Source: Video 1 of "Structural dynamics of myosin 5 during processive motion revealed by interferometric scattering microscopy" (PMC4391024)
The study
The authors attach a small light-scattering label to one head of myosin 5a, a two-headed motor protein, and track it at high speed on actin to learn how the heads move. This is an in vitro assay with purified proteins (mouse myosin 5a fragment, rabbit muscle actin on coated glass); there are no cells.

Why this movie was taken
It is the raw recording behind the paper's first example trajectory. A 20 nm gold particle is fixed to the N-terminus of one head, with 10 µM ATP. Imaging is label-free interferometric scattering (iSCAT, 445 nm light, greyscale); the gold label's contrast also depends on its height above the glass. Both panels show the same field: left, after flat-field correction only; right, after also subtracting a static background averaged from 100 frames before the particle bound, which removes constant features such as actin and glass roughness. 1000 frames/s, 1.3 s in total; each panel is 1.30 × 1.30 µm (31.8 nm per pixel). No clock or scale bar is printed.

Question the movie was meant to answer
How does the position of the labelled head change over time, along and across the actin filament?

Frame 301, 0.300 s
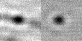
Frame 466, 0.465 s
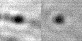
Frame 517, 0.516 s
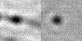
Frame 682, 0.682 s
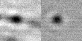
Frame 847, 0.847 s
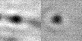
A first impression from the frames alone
The detached head occupies the same side of actin in all four releases. Seen: after each release the gold lies on average about 27-32 nm to one side of the line through its bound sites and about 33-48 nm ahead of its old site. No comparable excursion goes to the other side. Inference: the free head is held near a preferred place by the bound partner and the lever-arm joint, and does not swivel freely. Alternatives are that the glass blocks the other side, or that the projection hides positions above the filament. The first release rests on only two sampled frames.

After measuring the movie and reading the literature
Myosin's free foot swings to one side
In all four steps of this one recording, the labelled foot of a two-footed motor protein sits about 25-32 nm to the same side of its track after it lifts off, which is the main result the authors already published.

Limits first. This is one motor with four releases; one frame in three was available; and the tests that would identify the cause (many motors, filament polarity, suspended actin) cannot be run on these files.

Myosin 5a walks by releasing its rear head and landing it about 74 nm ahead. The first reader noticed that the released, gold-labelled head sits to one side of actin. It does, in 4 of 4 releases and 40 of 40 sampled detached frames. The mean offsets are 32, 27, 25 and 32 nm to the left of travel, 36-48 nm ahead of the old site, against 4-7 nm scatter across the axis when bound. Fit window does not matter, background shifts are at most about 3 nm, and an artificial on-axis spot is recovered within 2 nm.

Some measurements go against a simple reading. The raw panel gives only 13-18 nm, on the same side; dark actin pulling the fit inward is my inference. During bound dwells, 4 of 393 frames stray 15-26 nm to the opposite side, each in a single sampled frame. Contrast does not drop consistently at release, so height is unresolved here. Video 2 repeats the finding only weakly: 2 of 11 steps show a clear side position, both left. Of 18 acceptable dim frames, 5 are left, none right and 13 near the axis; without my after-the-fact quality cut, 8 of 35 fall right, at poorly fitted positions.

The best explanation is the authors': the bound lever and a preferred angle between the levers hold the free head beside actin, from where it swings to the next site. I see the sidedness; the joint is inferred. The paper supplies most of the support: a pooled density with a 40 nm side peak, both heads on the same side, and no step with both sides in several thousand. Modelling needs a joint constraint and finds cover-slip exclusion unlikely to create the peak. Glass remains the main rival for this movie alone. Side is set per run: 66% right, 33% left, changing in 40% of filament switches, so it does not follow filament polarity. Free rotation predicts about 56 nm ahead and 15-20 nm off axis, a poorer fit.

None of this is new. The abstract states it, Fig. 1B plots this very recording, and the supplements show it with a small dye, for a detached leading head, and at three ATP levels. The smaller offset here may be molecular tilt, an effect the paper already describes with an example. Observation confirmed, interpretation supported mainly by the paper, novelty none.

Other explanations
(1) Glass blocks the other side, or sets which side is used. This movie cannot exclude it. Against: the authors argue upright molecules would show no preference, and none used both sides; simulations with a cover-slip find volume exclusion unlikely to create the extra peak. About 13%. (2) Projection hides positions above actin. Height is not resolved here: mean contrast versus the preceding dwell goes 131 to 177, 159 to 172, 171 to 164 and 191 to 176, which does not show the consistent drop the paper describes on average. Projection can shrink the offset but alone does not put 40 of 40 frames on one side. About 3%. (3) Tracking, background or drift: controls bound it at 2-3 nm, far below 25-32 nm; the smaller raw-panel offset is the one discrepancy. About 2%. (4) Gold sticking to glass beside actin: against it, the same offset at four places about 70 nm apart with forward trips, and the authors report no non-specific binding. About 2%. (5) Free swivel averaged by the camera: the paper expects 56 nm ahead and 15-20 nm off axis; measured 36-48 ahead and 25-32 off, closer to the constrained state but not at its 40 nm. Disfavoured, not excluded by one run.

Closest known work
Nearest: PMC4391024 (source, opened): the identical result, plotted from this same recording; its pooled offset is 40 nm, mine in this run 25-32 nm. Nothing is left as new. PMC7054003 (opened in passages): polymer model with a preferred joint angle reproducing the contour; theory, no new observation of side. PMC10990141 (opened in passages): later iSCAT by overlapping authors, on stride length between bound sites. PMC3075224 (search result only, not opened): myosin Va recovery stroke. PMC4256461 (search result only, not opened): high-speed AFM of myosin V. Dunn and Spudich 2007 (not opened; known through the source and PMC7054003): 40 nm gold on the lever arm, symmetric cloud; the source attributes the difference to localisation noise.

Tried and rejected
Video 2: the first tracker jumped to a static dark spot and the second lost the particle after frame 331; replaced by a path-constrained fit. Without a quality cut it gives 8 of 35 frames to the right. A first synthetic-spot control was invalid because its background still held the real particle; replaced by per-frame residuals. Contrast as height was dropped because bound contrast drifts and the change at release has no constant sign. Side fixed by filament polarity is contradicted by the paper's mixed runs.

